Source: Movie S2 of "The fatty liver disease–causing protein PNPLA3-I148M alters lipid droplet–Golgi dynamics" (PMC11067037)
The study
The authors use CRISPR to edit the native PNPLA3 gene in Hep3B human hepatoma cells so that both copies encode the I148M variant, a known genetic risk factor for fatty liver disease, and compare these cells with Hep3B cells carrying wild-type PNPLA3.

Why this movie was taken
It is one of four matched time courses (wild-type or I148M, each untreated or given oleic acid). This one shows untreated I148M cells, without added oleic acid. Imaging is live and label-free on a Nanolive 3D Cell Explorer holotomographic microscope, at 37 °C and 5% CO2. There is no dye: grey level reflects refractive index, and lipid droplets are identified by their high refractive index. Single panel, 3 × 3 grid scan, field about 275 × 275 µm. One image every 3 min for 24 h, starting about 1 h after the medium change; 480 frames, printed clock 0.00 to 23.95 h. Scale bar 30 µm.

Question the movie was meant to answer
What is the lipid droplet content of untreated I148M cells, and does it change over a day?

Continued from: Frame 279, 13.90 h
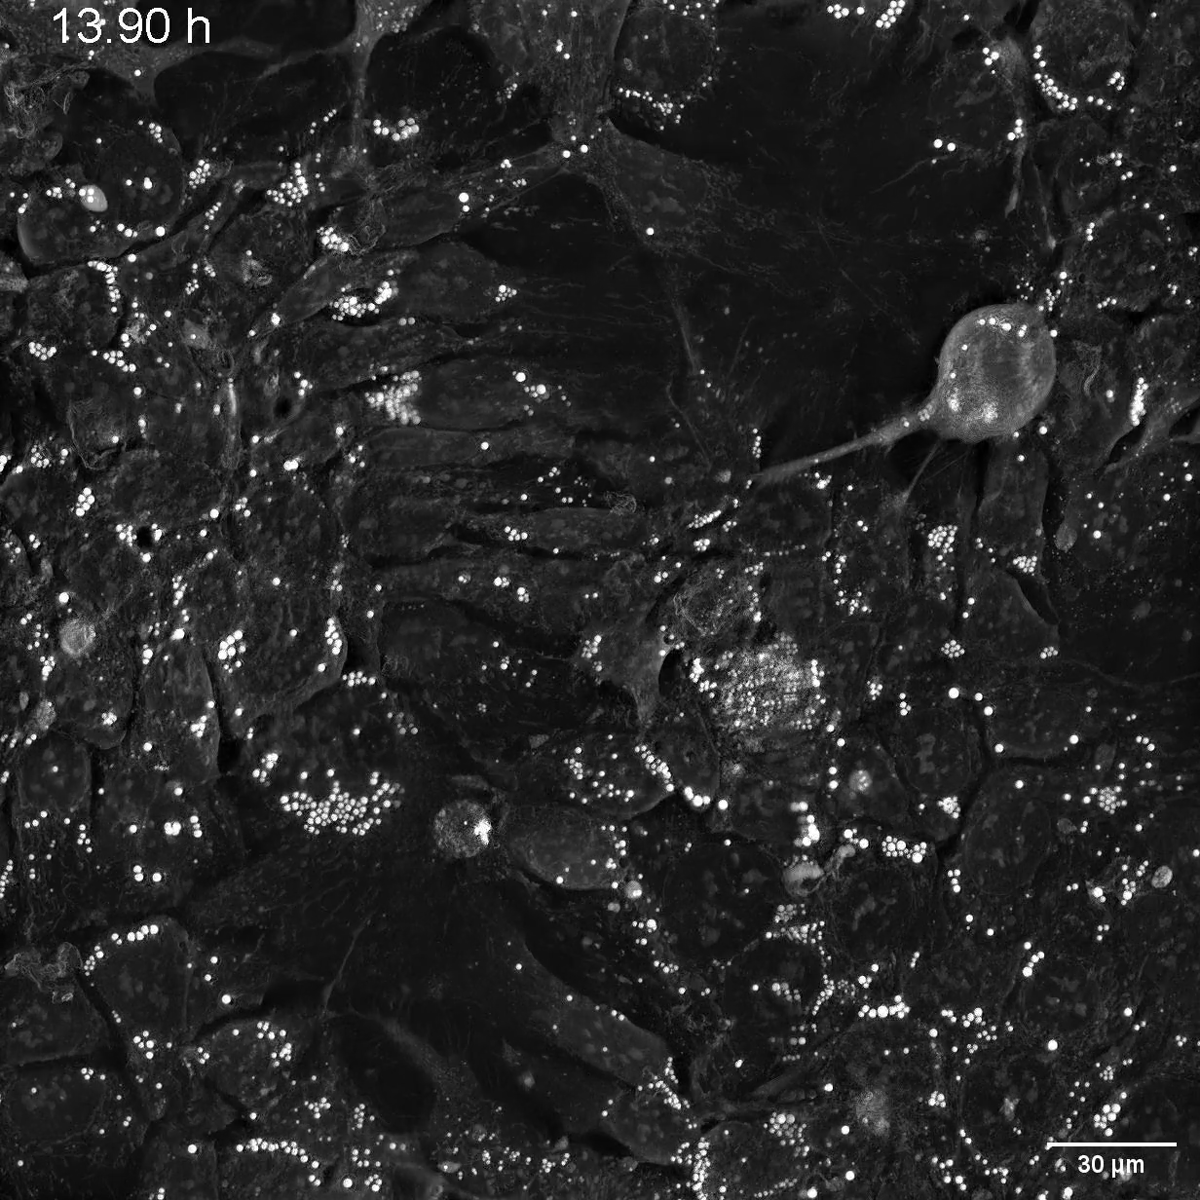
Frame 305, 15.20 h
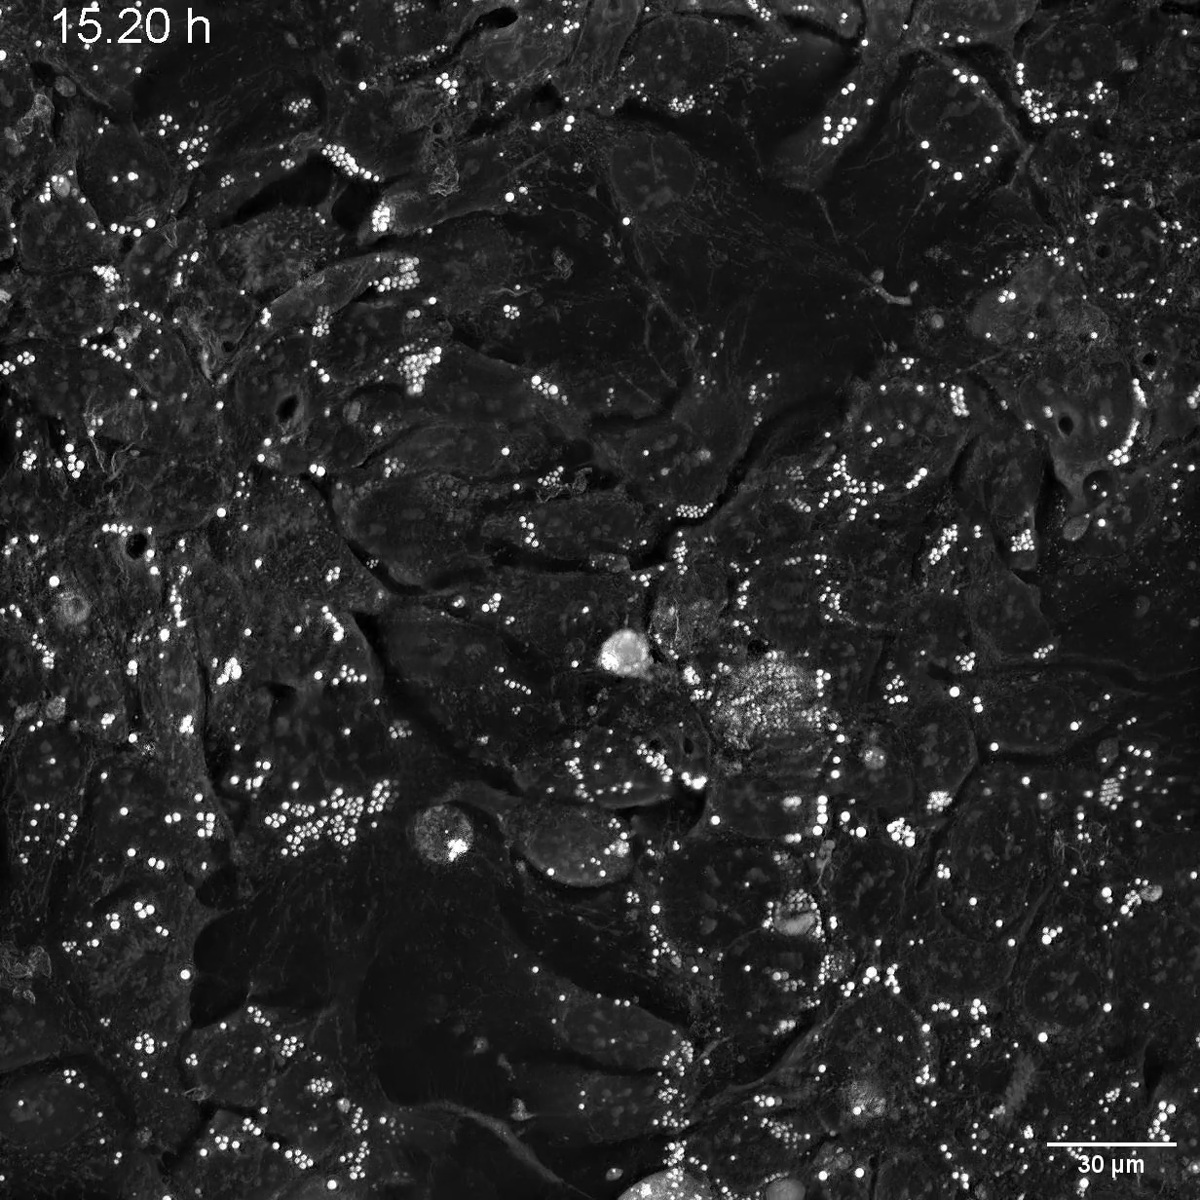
The second I148M large cell completes its division, while a smaller neighbour shrinks and probably begins to die. By 14.1 h a furrow has cut the round cell in two, confirming mitosis. The daughter on the old retraction fibre widens along it and is flat by 14.55 h, probably re-adhering at retained contacts; the other thins more slowly. The first carries most of the visible droplets, which by 14.75 h ring a probable re-formed nucleus, another unequal share-out of existing fat.

The angular cell beside the granular one brightens sharply by 14.1 h, loses its arms and is a dense body roughly 12 µm across by 15.0 h, uncleaved. Water loss and condensation, as in apoptosis, fit better than mitotic rounding, although extrusion remains possible. Its brightness therefore reports concentrated cell mass, not new lipid.

At the bottom edge, another cell becomes thick and rounded, possibly entering mitosis. Elsewhere droplets loosen or regroup but stay separate, with no clear net change.

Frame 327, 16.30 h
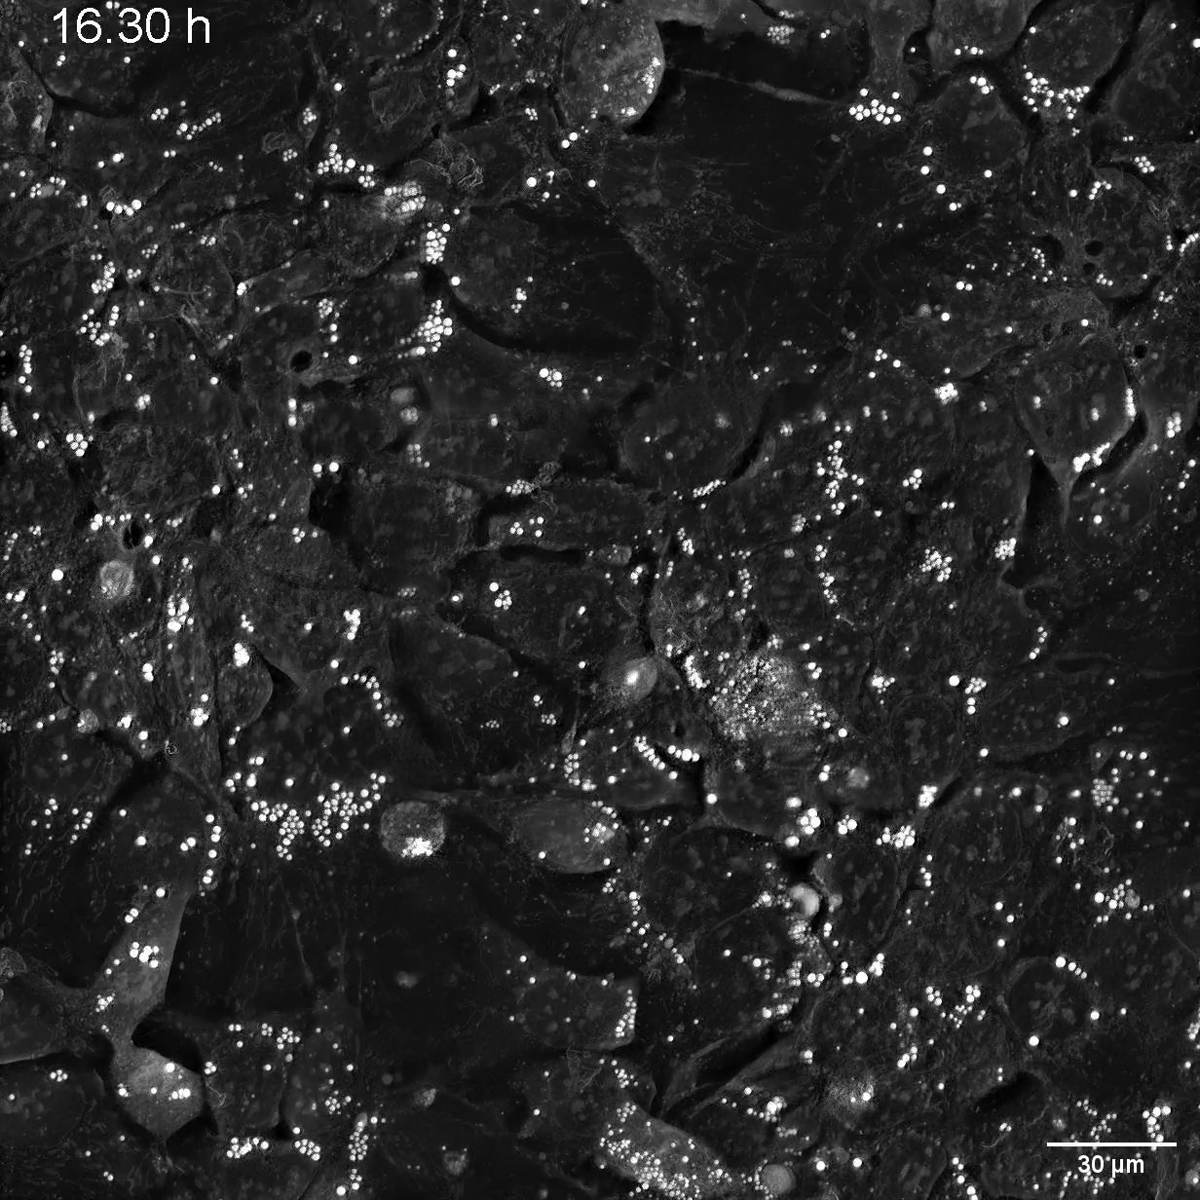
The I148M cells are dividing in quick succession, and their fat goes along largely unchanged. Near the upper gap, a cell thickens by 15.4 h, becomes a ragged two-lobed body by 15.75 h, probably in cytokinesis, and has flattened by 15.95 h. Below it, another compacts and is two daughters by 15.95 h, both back in the sheet by 16.3 h. Left of the bare area, a contracting cell is now two droplet-bearing lobes on a narrow neck, probably a third division.

The dense body beside the granular cell never cleaves or respreads. It turns granular, then smaller and dimmer after 15.55 h, as expected if a dying cell loses mass through leaking membranes, though movement out of depth is possible. The droplet-rich cell at the bottom edge elongates and flattens, without a visible furrow. A top-edge cell thickens beside a new gap, fate unclear.

Droplets remain separate and similar in size, with no clear net change.

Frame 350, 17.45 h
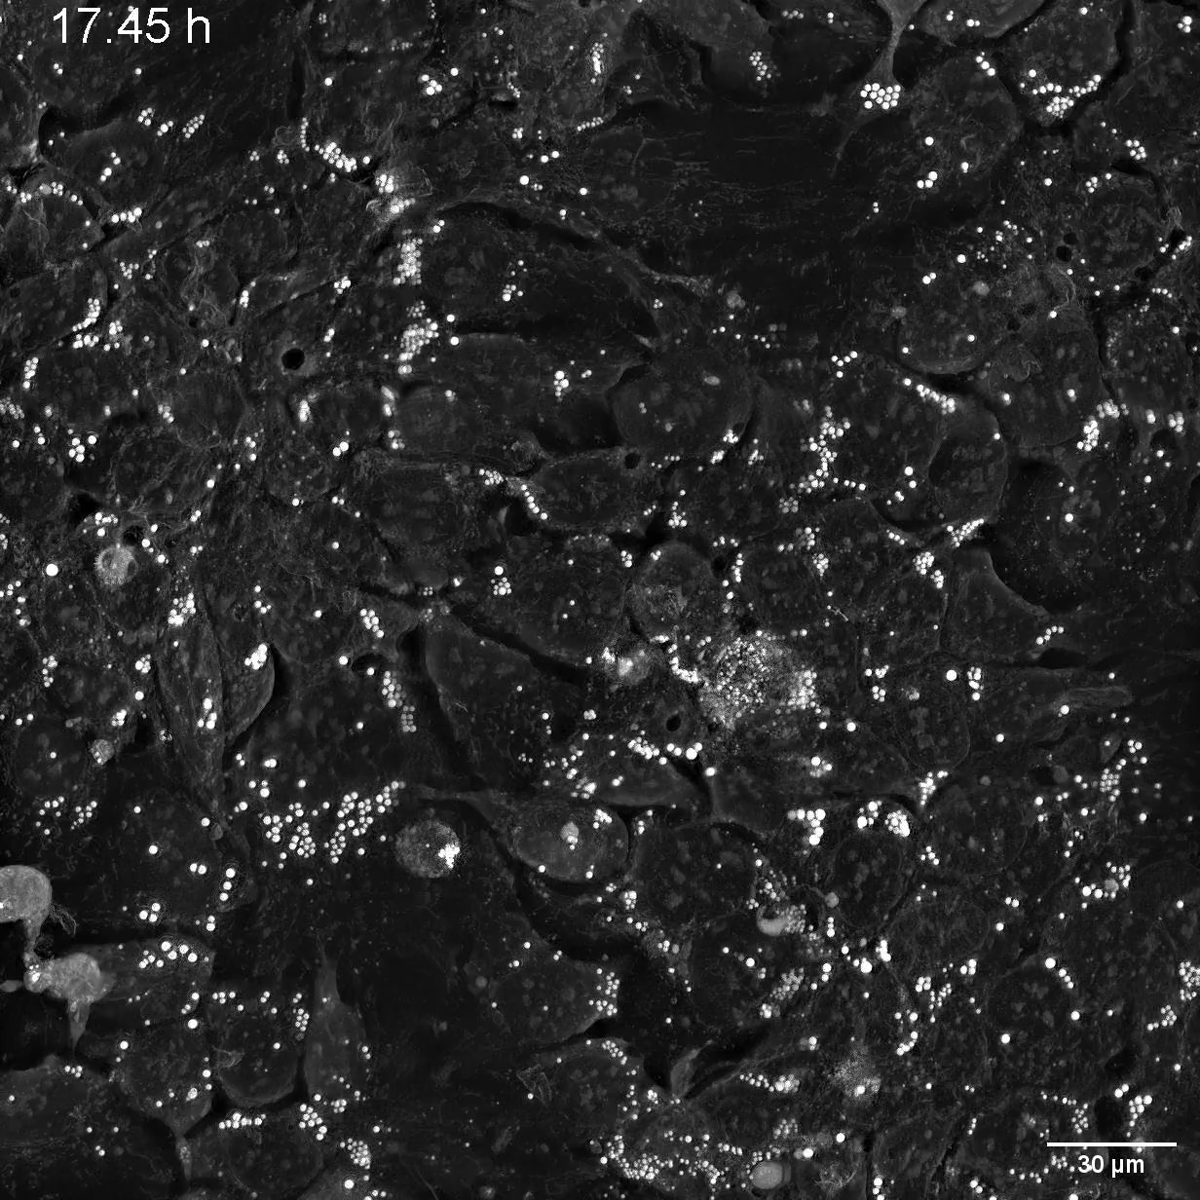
The I148M cells keep dividing and share out existing fat without visibly spending it. The two-lobed cell left of the bare area flattens by 16.7 h into two droplet-bearing sheets, confirming the division I suspected. The top-edge cell beside the gap also proves mitotic: it is round at 16.5 h, two-lobed at 16.7 h and two daughters by 16.9 h. These flatten by 17.45 h, and one spreads into part of the gap, probably by renewed adhesion and actin-driven protrusion.

At the left edge, a neighbouring cell draws in from about 16.9 h, is round by 17.25 h and by 17.45 h is cleaved into two compact lobes on a narrow bridge. Few droplets are visible in them, though the cell is cut by the field edge.

The droplet-rich cell at the bottom edge finishes flattening, its droplets spreading apart. It was cut off by the field edge when rounded, so a sister could lie out of view and a division there stays possible. The condensed body beside the granular cell stops fading and persists as a compact body about 8 µm across, like dead-cell remains that neighbours have not removed. The rolling body's patch shifts again without spreading. Droplets stay separate and similar in size, with no clear net change.

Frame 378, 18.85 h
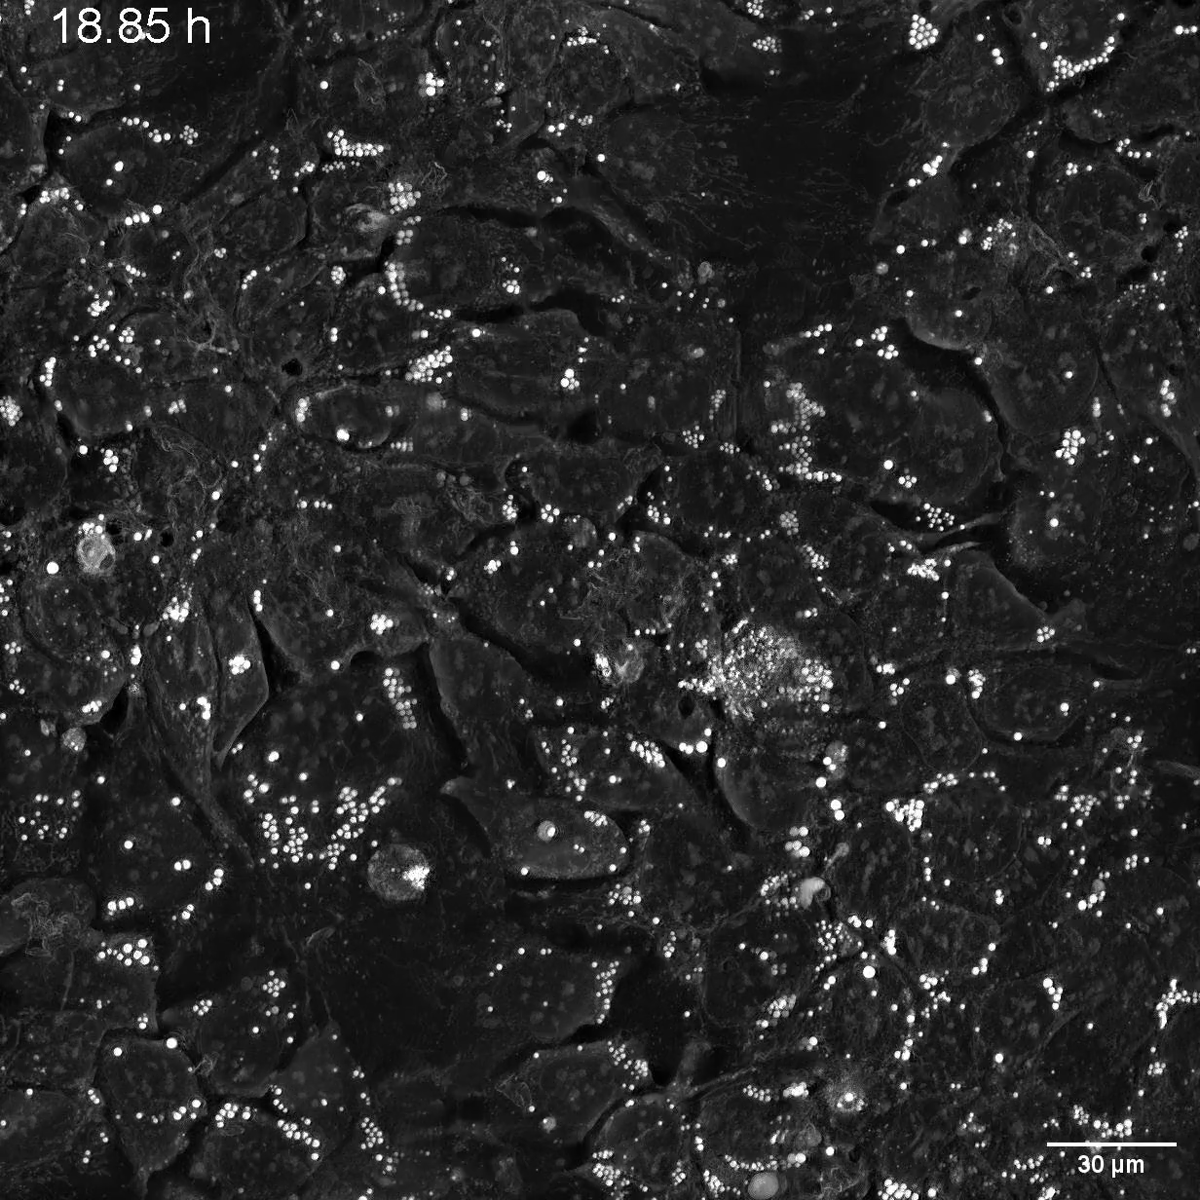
The I148M cells settle after their latest division, and nothing new clearly rounds up. The two compact daughters at the left edge re-spread unequally fast: the lower is largely flat by 17.7 h, while the upper stays thicker until about 17.9 h and has joined the sheet by 18.15 h, filling the gap beside them. A fine thread still links them at 18.15 h but is no longer distinct by 18.85 h, perhaps because the intercellular bridge was cut or covered. Few droplets appear in either even when flat, so their low load is probably real, not hidden by rounding.

Elsewhere, a cleft opens along a large cell right of centre by about 18.4 h, probably as neighbours pull on or lose contact with it. Its droplets stay gathered along the opposite side. The big daughter's droplet patch keeps nearly the same layout, and the rolling body remains unspread. With that patch so stable for 1.4 h, rapid net lipolysis or droplet growth looks unlikely there, though slow, balanced turnover remains possible.

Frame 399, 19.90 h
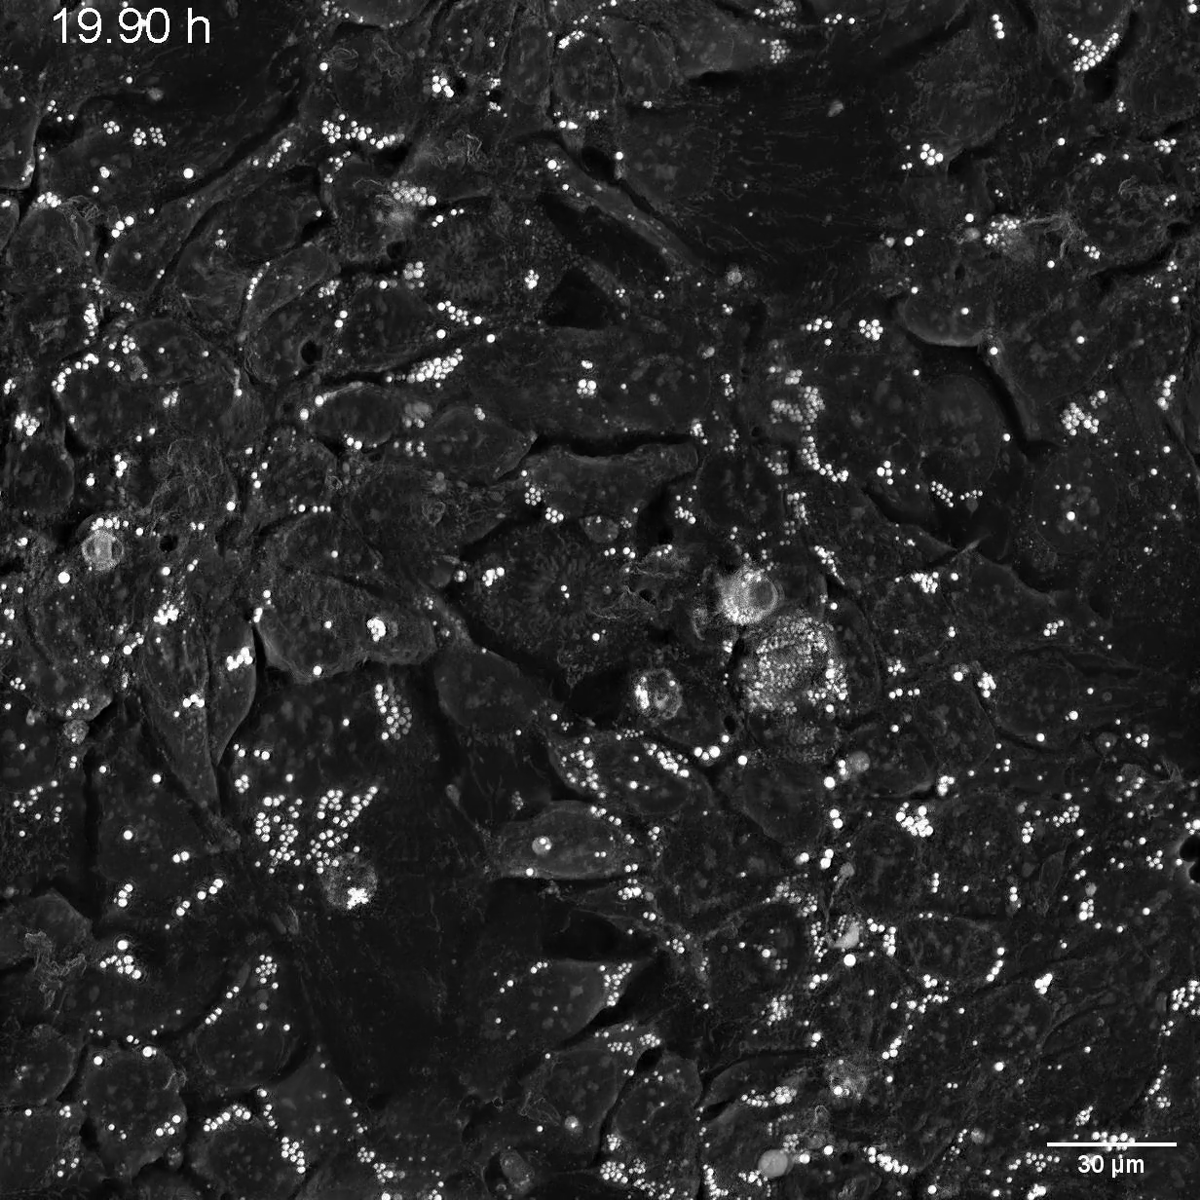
An I148M cell beside the granular cell collapses within about half an hour, probably by dying. It draws in by 19.4 h, is a bright, angular body by 19.55 h, and has rounded by 19.7 h around a smooth low-index compartment, perhaps a vacuole or the nucleus. By 19.9 h it is dimmer and granular, with no plate or furrow. The order (condensation, then apparent loss of mass) repeats that of the earlier shrinking neighbour, so water loss followed by membrane leakage fits better than mitosis, though movement out of depth could also dim it. Its brief brightness is concentrated cell mass, not lipid.

The granular cell itself pulls from a ragged patch into a sharply bounded, rounded mass, crowding its existing granules and droplets; whether it is stressed or entering division is unclear. The rolling body shifts toward the big daughter's droplet patch, and a gap opens between upper cells. Elsewhere droplets stay separate and similar in size, without a clear net change.

